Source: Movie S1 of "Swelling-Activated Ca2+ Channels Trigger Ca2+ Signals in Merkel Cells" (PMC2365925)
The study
The authors purify Merkel cells, epidermal cells of touch receptors, from the skin of 3- to 6-day-old Math1/nGFP mice by cell sorting, culture them, change the osmolality of the bath and record the cells' responses, to test whether isolated Merkel cells respond to a mechanical stimulus.

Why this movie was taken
It follows the cell surface in three dimensions while the bath is changed. One Merkel cell, two days in culture, is perfused with 20% hypotonic solution (232 versus 290 mmol/kg). Fluorescent 0.1 µm microspheres settled on the cell beforehand; white spots mark their positions, and those on the coverslip have been removed. Each frame is a projection of a confocal z-series, taken every 7 s (63x objective). The paper does not explain the red background, the short coloured lines or the colour bar at lower right. The grid spacing is not stated, nor is the frame at which perfusion starts.

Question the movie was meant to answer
Does the shape or volume of a Merkel cell change during hypotonic perfusion, and if so, how and when?

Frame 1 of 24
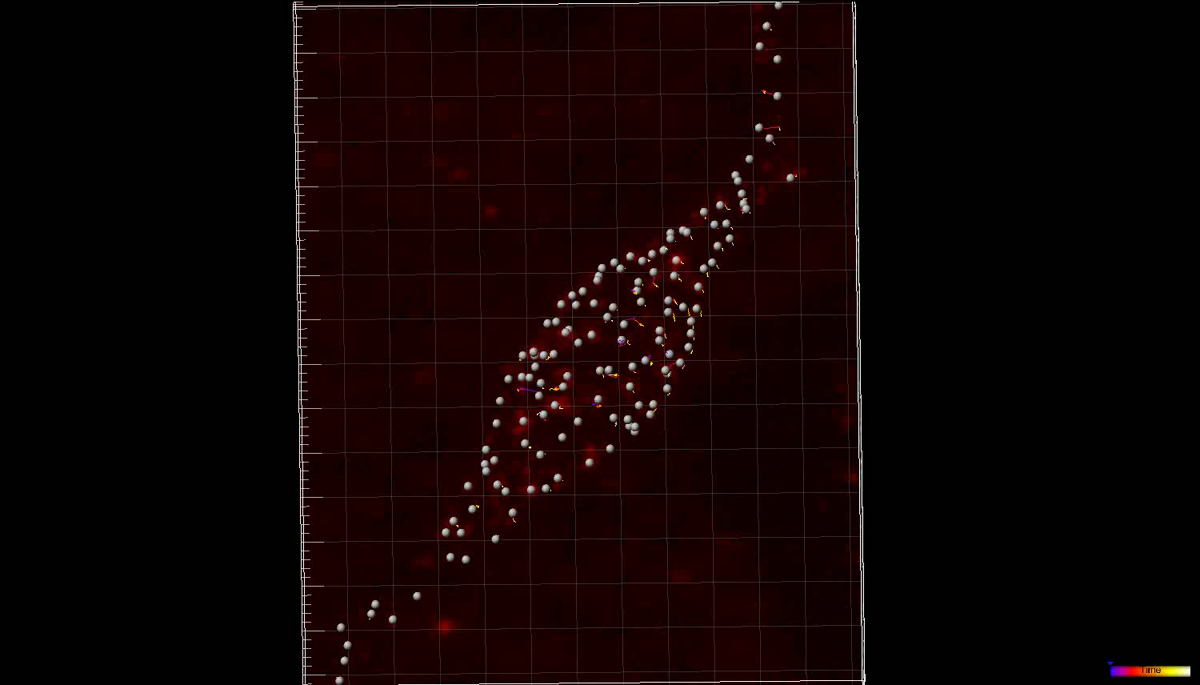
The subject is one isolated Merkel cell, an epidermal cell that in skin sits against a sensory nerve ending as part of a light-touch receptor. In other work, depolarised Merkel cells open voltage-gated calcium channels and can release transmitter; whether they sense force themselves is what this study asks. Here the nerve and neighbouring keratinocytes are gone, so any response must arise in the cell itself.

Diluting the bath should draw water in across the membrane. A perfect osmometer would gain about 25% of its osmotically active volume (290/232), but only about 8% in each dimension if it swelled evenly. An attached cell may instead mostly rise, unfolding spare membrane or stretching it, and later shrink by losing ions and water.

The beads report surface position, not volume directly. They outline a spindle-shaped body tapering into two processes at opposite ends, so the cell is spread and polarised, with no visible rounding or blebs. I take this as the starting shape, though perfusion may already have begun. The short lines are probably bead tracks coded by time; if they cover the whole recording, most displacements are small compared with the cell, and the few long ones could be sliding beads or tracking errors.

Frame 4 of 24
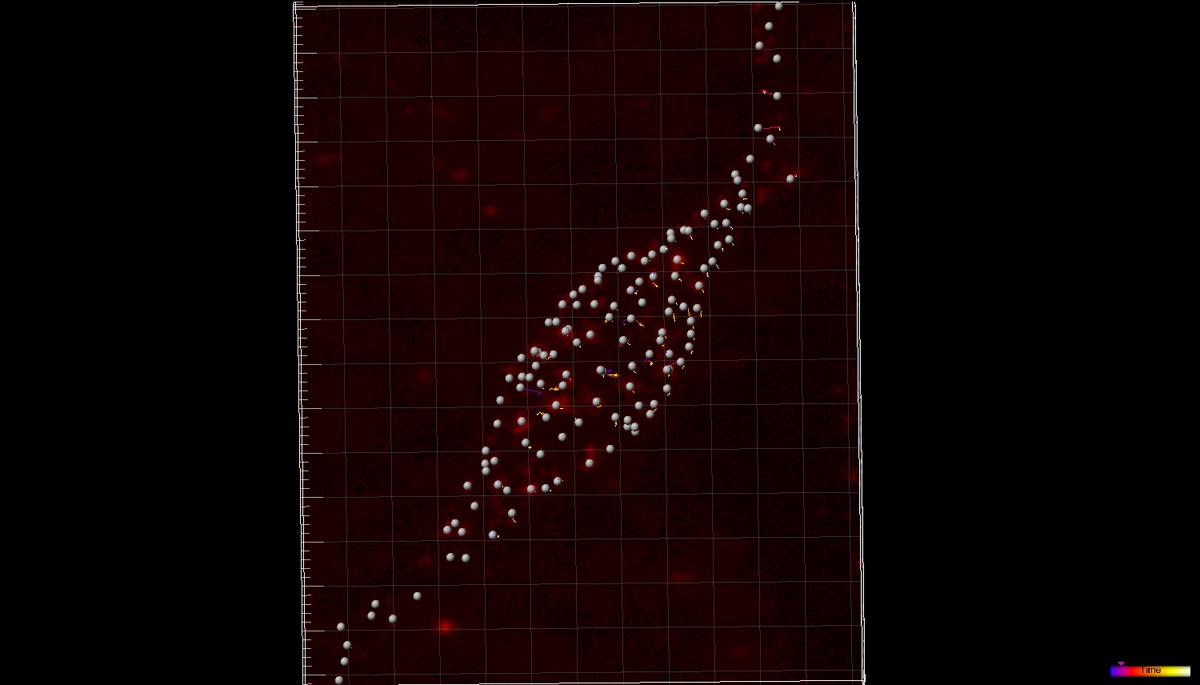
The Merkel cell has not measurably swollen or changed shape over these 21 s: beads along both flanks and both processes keep their places to within about a bead's width, and the distance between the flanks holds to about 0.2%, with no coordinated outward movement. Either the dilute solution has not yet reached the cell, or little water has entered, or early swelling is going into height, which this near-vertical view barely shows. Spare membrane folds could also absorb a small volume gain without moving the edges.

One bead over the body jumps a little over two bead widths toward the nearer flank in a single step, and a few others shift by up to a bead, but their neighbours do not follow. Swelling should carry neighbouring beads together, so these are probably beads sliding on the surface or tracking mismatches.

The tracks already carry late-time colours, supporting the earlier guess that they span the recording. Many on one flank end in late colours just beyond their beads, so modest movement there probably lies ahead.

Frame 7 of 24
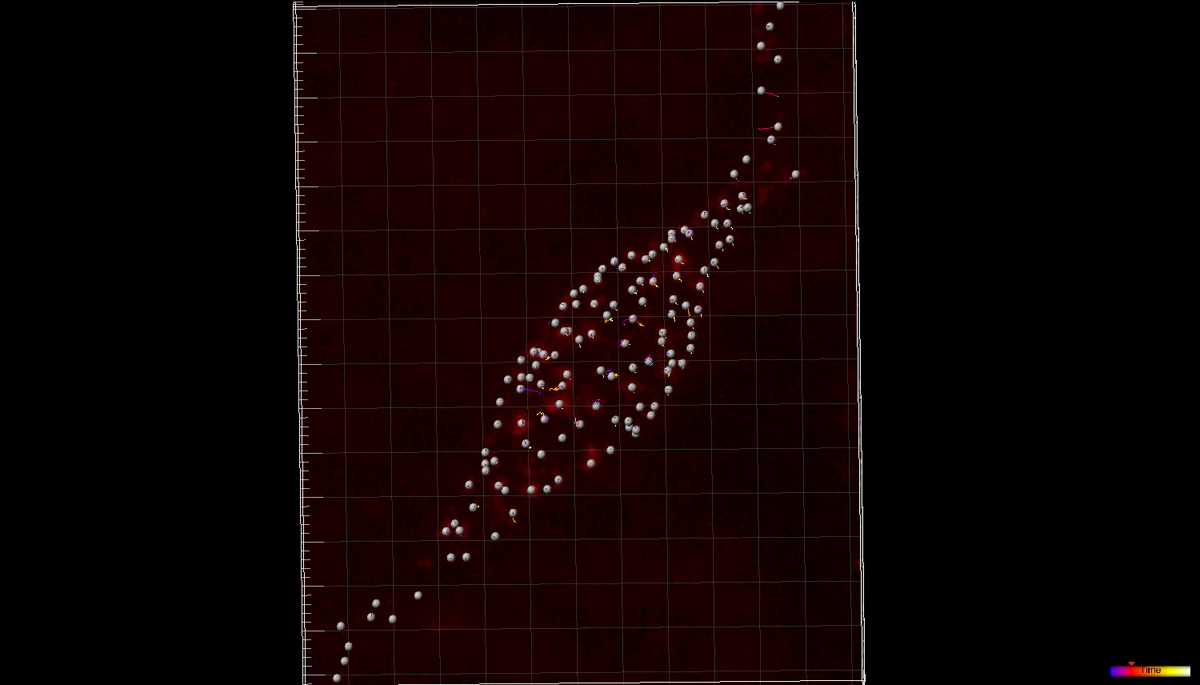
The Merkel cell probably begins to widen here. Up to 35 s the distance between its flanks holds to within 0.3%; in the next 7 s step it grows by nearly 2%, about a fifth of a bead, as beads along both flanks move away from the body's midline. The processes do not lengthen, so a change of magnification, which would stretch them too, does not explain it. Water entering the thick body would, although one step is little to go on.

Axial position may also be changing. Early-coloured track segments emerge through beads over the body first, and more weakly through beads on the processes, as expected if the body shifts more along the viewing axis. Swelling should lift the thick body more than the thin processes, so this lead fits. However, the direction is uncertain, and in the same step several fluorescent spots beside the cell vanish while those on the body keep their brightness, and one flank bead drops out. A common focus shift, perhaps as solution flow changes, therefore accompanies the widening.

On one process, two beads abruptly cross its width in opposite directions while their neighbours stay put, which suggests tracking mismatches rather than deformation of the process.

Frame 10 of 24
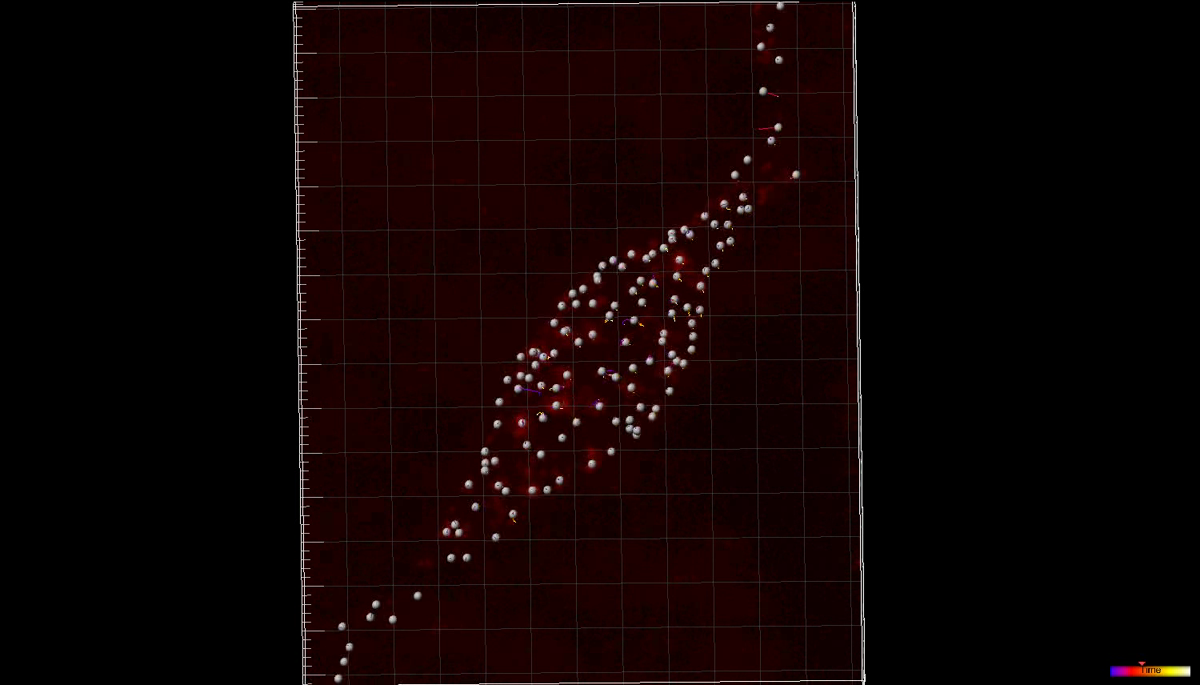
The Merkel cell goes on widening and is already slowing. By 63 s its flanks stand a little over 3% further apart than at the start, about 0.4 bead in all, with each 7 s step adding less than the one before. Nearly all beads on both flanks move outward relative to those along the midline, by about a fifth of a bead on each side. The body lengthens by about 1% at most and the processes not at all. No further fluorescent spots beside the cell are lost, so a continuing focus shift is unlikely to drive this. Fast water entry that levels off as the osmotic difference runs down is the simplest reading.

The uneven growth makes mechanical sense. In a pressurised cylinder, wall tension is greater around the girth than along the length, and the two processes probably anchor the long axis. Adhesions and cortical actin at the margin would also hold back widening, so more of the volume may go into height, which this view cannot show.

One bead over the body creeps about two-thirds of a bead toward the nearer flank, much further than its neighbours. This is probably local sliding or membrane movement on top of the shared widening.

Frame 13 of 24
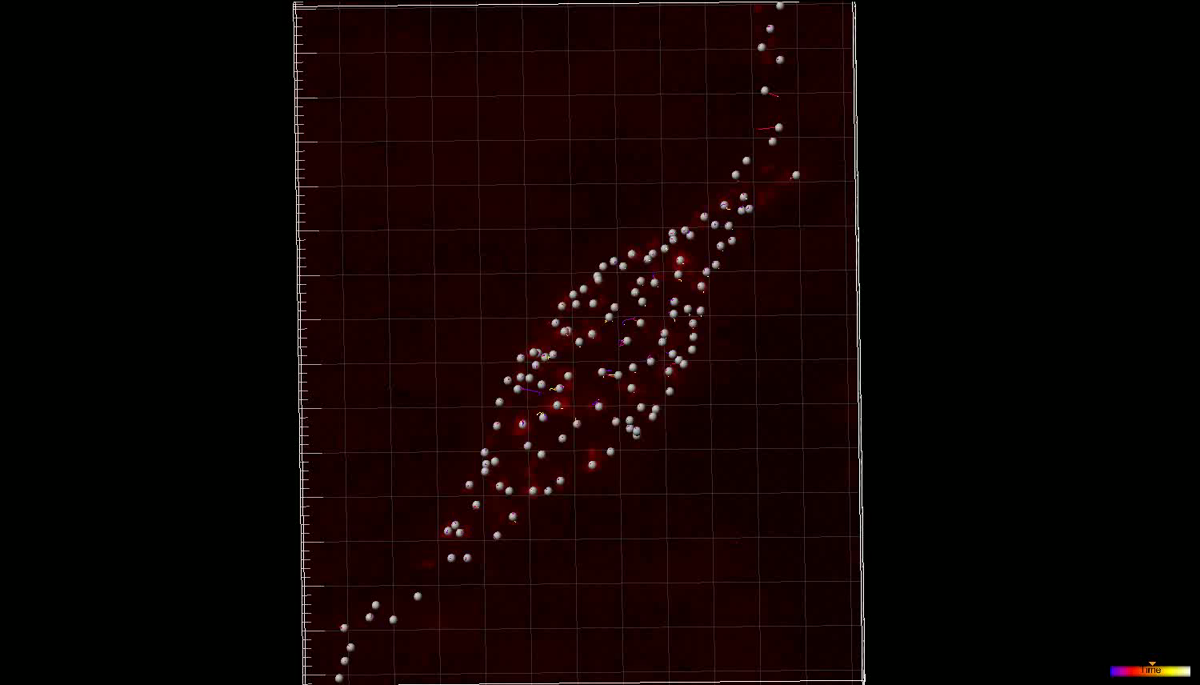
The Merkel cell has stopped widening but stays wide: from 63 to 84 s its flanks remain about 3% further apart than at the start, with no further growth and no shrinkage. A new balance is the simplest reading, whether the osmotic difference has run down or the cortex and adhesions now resist further spread. Merkel cells bear actin-rich microvilli. If these persist in culture, they could supply the small amount of extra surface without stretching the membrane, but nothing here shows them unfolding.

Other movement is confined to a few beads over the body. One advances about two-thirds of a bead, mostly in a single 7 s step, while another creeps less than that. Even swelling should spread neighbours apart smoothly, so local sliding or movement of membrane over the cortex fits better.

In the latest frame, early track segments appear more strongly through beads on the processes. The whole background is redrawn at the same moment, probably by the video encoding, so this is not good evidence of a sudden axial shift. Height remains unresolved.

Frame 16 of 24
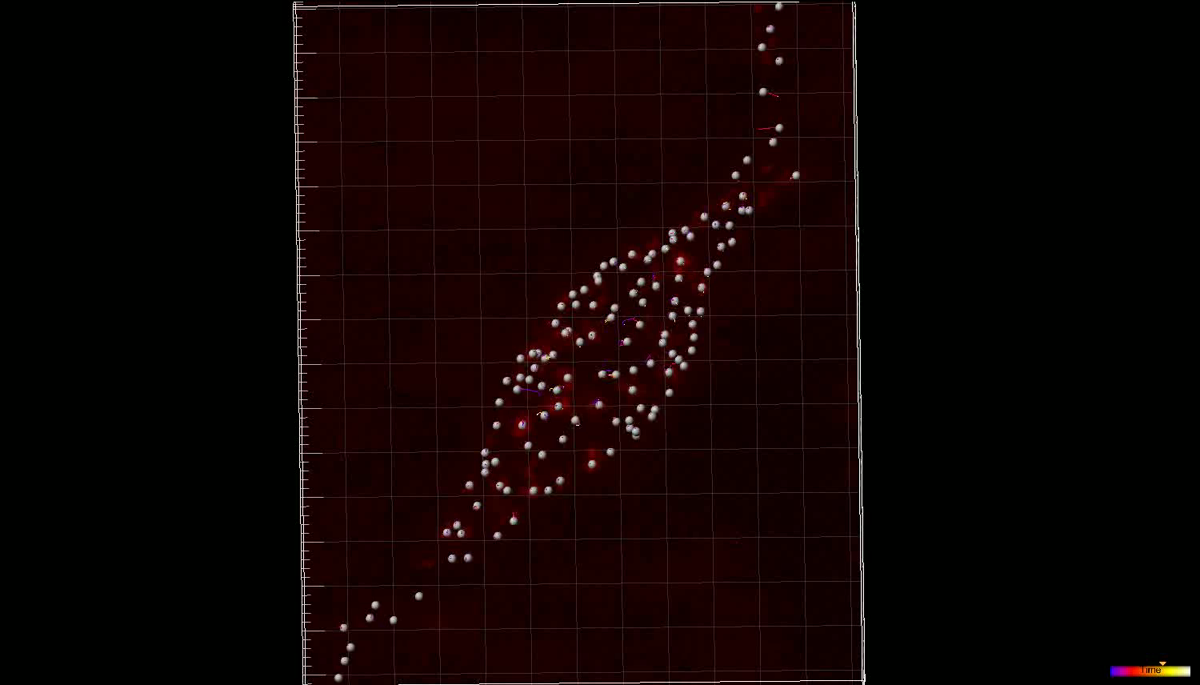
The Merkel cell holds its slightly widened shape through about 105 s, which now limits how it has swollen. The body is roughly 15 bead diameters wide, so an even 8% swelling would push each flank out by about half a bead. Instead each flank has moved out by about a fifth of a bead, between 3 and 4% in width, with about 1% or less in length and no lengthening of the processes. Full, even swelling of an ideal osmometer has therefore not occurred. A smaller gain, a gain taken mostly in height, or partial volume regulation would all fit.

Over the body, a few beads step by about a third to two-thirds of a bead in mixed directions, and one beside the base of a process moves outward. Two beads near the middle draw slightly closer, the opposite of surface expansion. Local membrane or cortex movement, bead sliding or localisation error probably explains these steps, which are as large as the shared widening and appear only bead by bead. Height remains unresolved.

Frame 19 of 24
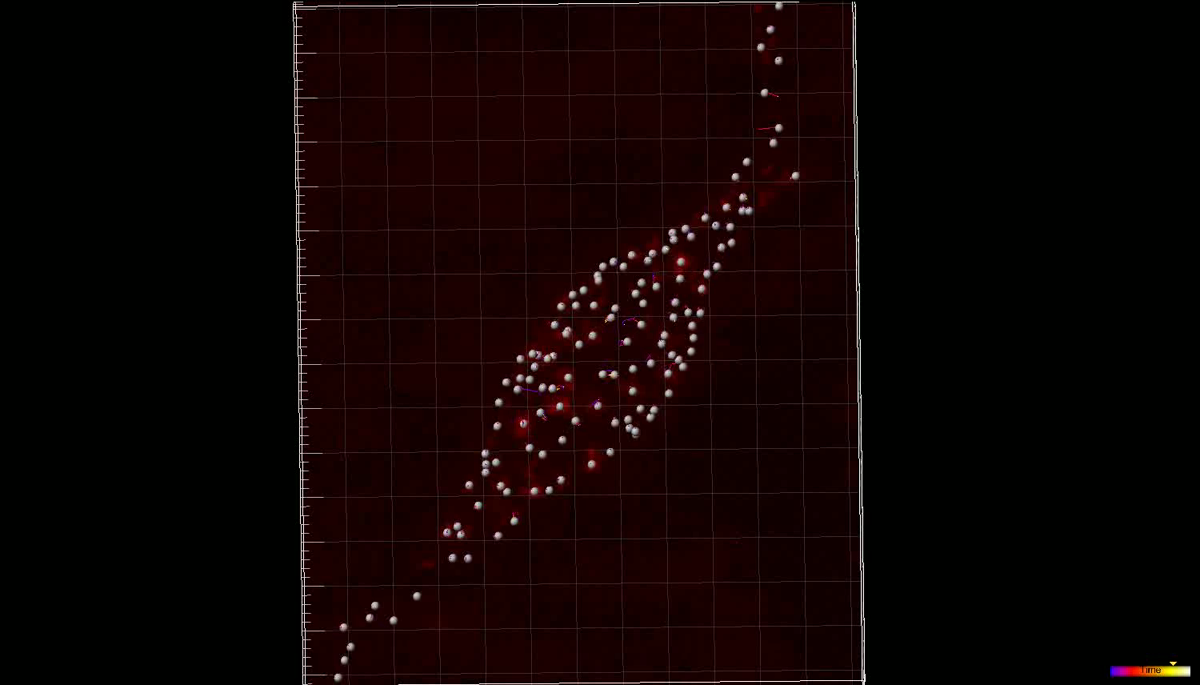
The Merkel cell stays widened at about 126 s: its flanks remain 3 to 4% further apart than at the start, neither spreading on nor drawing back. Many cells swell quickly in dilute solution and then shrink by releasing ions, as cultured kidney cells do (PMC4355067). Over the hour-like course of that recovery a minute is short, so the lack of shrinkage in the 63 s since widening levelled off does not rule out slower volume regulation. Growth in height remains untested in this view.

The other movement is local. Over the body, one bead creeps about half a bead toward the nearer flank and then slows, while a neighbour goes the same way by slightly less and a third, close by, hardly moves. A small patch of membrane or cortex shifting, or beads sliding, is likelier than expansion.

Another bead nearer the midline jumps by well over half a bead and returns within one 7 s step. No membrane deformation is needed to explain that; it strengthens the case for localisation error in some of the earlier single-bead steps, but not in the widening, which many beads share and keep.

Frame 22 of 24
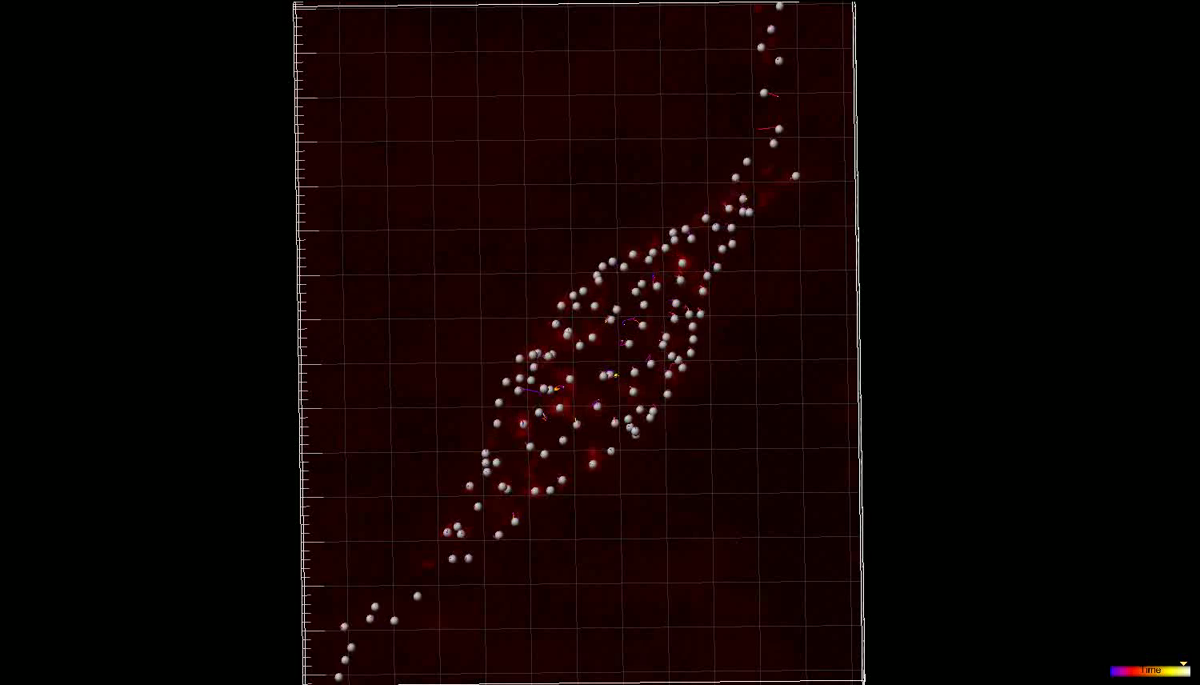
The Merkel cell keeps its extra width at 147 s: the flanks are still about 3% further apart than at the start, with no clear recovery. The body has begun to turn very slightly about its middle, and most beads share a slow drift that is larger toward one process. Because the drift carries both flanks the same way, one flank now looks displaced much further than the other, although both moved outward about equally when the body widened.

Local surface movement has nearly stopped in the bead that crept toward a flank; it advances by only about a sixth of a bead and stays close to its almost stationary neighbour. Near the midline, one bead moves about half a bead toward its partner in the last step. These neighbours approach rather than separate, so surface expansion does not explain them; sliding beads or small membrane and cortex movements would. The midline step is a single time point and could be localisation error, since the same bead shifted by a quarter of a bead and returned shortly before.

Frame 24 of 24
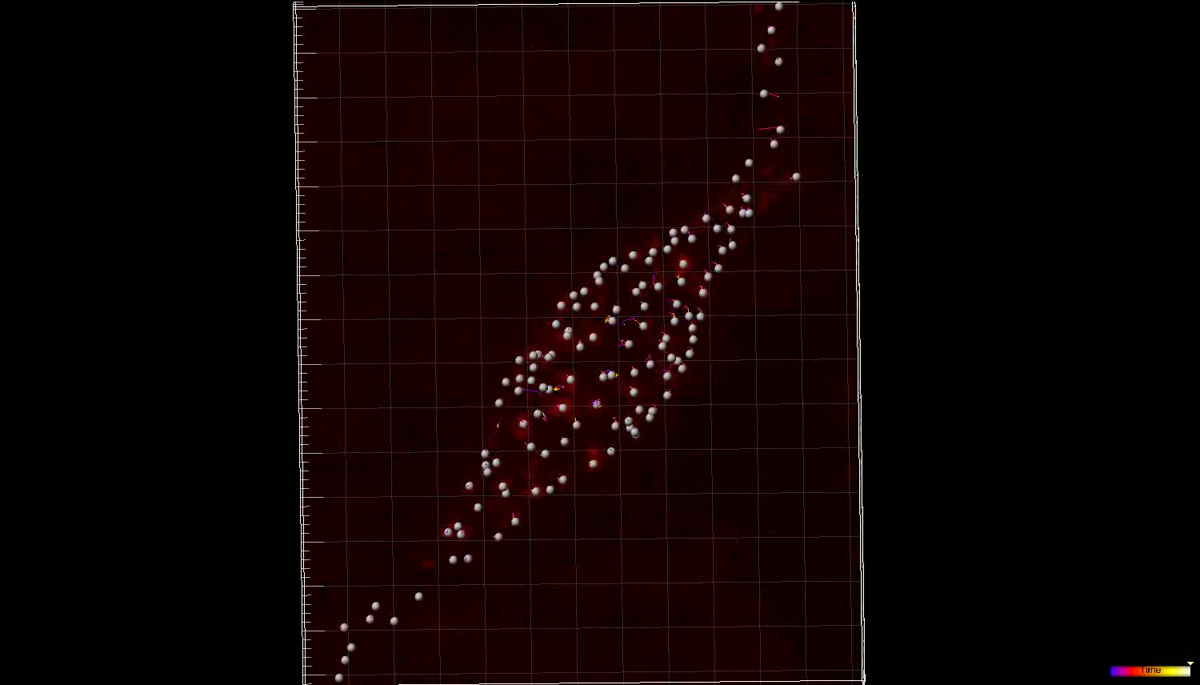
The Merkel cell ends the recording, at 161 s, still about 3% wider across the body than at the start, with no recovery. In these last steps flank beads move by no more than about a fifth of a bead, while the cell shares a slight common drift and turn. The flank movement predicted from the track colours did come: part was the widening between 35 and 63 s and part is this slow drift.

Over the body, the midline pair drifts slightly apart again, so their earlier approach partly reverses, favouring localisation error over lasting membrane movement. More beads agree on a slower change: since 63 s, those along the midline have shifted about a quarter to a third of a bead further toward one flank than either flank has moved. The free upper surface may be leaning, or changing height under a slightly oblique view. One flank bead disappears, leaving only its track; it may have detached or escaped detection, and its neighbours hold still, so this is no sign of local blebbing.

Over the whole movie, the body shows a small, quick and lasting widening, without rounding, blebs or later shrinkage. How much volume it gained depends on height, which needs a side view or the axial bead positions, plus the perfusion start time.

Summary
An isolated Merkel cell in a 20% dilute bath should take up water and swell unless water entry is slow, volume regulation keeps pace or the cortex resists. The 25% gain of an ideal osmometer would widen this body, about 15 beads across, by roughly one bead if even. The cell stays a spindle with two processes from 0 to 161 s, without rounding or blebbing, but its body does widen.

The flanks keep their separation to within 0.3% for the first 35 s. They then move apart by a little over 3%, about 0.4 bead in all, between 35 and 63 s, and stay 3 to 4% apart until the end. Both flanks move outward from the midline by about equal amounts. The body lengthens by about 1% at most and the processes do not lengthen. A slow drift and a turn of about one degree follow, which make one flank look more displaced than the other. Individual beads over the body also wander, some probably through tracking error.

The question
This movie answers the question in part. The cell's shape changes slightly: its body widens by 3 to 4%, starting between 35 and 42 s and levelling off by about 63 s, with no recovery in the next 98 s. The quick rise and plateau are what water entry would give. The size is less than half of what even, ideal swelling predicts. Volume is not measured, because the near-vertical view hardly shows height, where an attached cell might swell most. Track segments emerge through beads on the body before those on the processes, which hints at an axial change, but its direction is unknown. One caution remains: several fluorescent spots beside the cell vanish in the step when widening starts, so focus shifted too. A change of magnification would have stretched the processes as well, and did not. Perfusion start, axial bead positions and an isotonic control would decide.

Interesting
1. The body widens more than it lengthens, while both processes keep their length. Pressure in a cylinder loads the girth more than the length, and attached processes could hold the long axis. Confidence is moderate for the pattern, low for the mechanism. Measure local height and membrane tension, with labelled adhesions and actin, and repeat after disrupting actin.

2. Widening starts after a delay and ends within about 30 s, without recovery. In the paper's calcium movie, Merkel cells under the same dilution raise calcium at different times, two within about 20 s of its start and one some 25 to 30 s later, and then stay high, while keratinocytes do not respond. A small, lasting surface strain could therefore be the stimulus, but the two movies share no clock. Confidence is low to moderate. Image calcium and bead positions in one cell, with the arrival of solution marked by a dye.

3. After the widening levels off, midline beads shift toward one flank by a quarter to a third of a bead more than either flank moves, and a few single beads creep apart from their neighbours. The upper surface may lean or change height, membrane may slide over the cortex, or beads may roll or be mislocalised. Confidence in a biological cause is low. Compare fixed cells, isotonic perfusion and membrane-anchored beads.

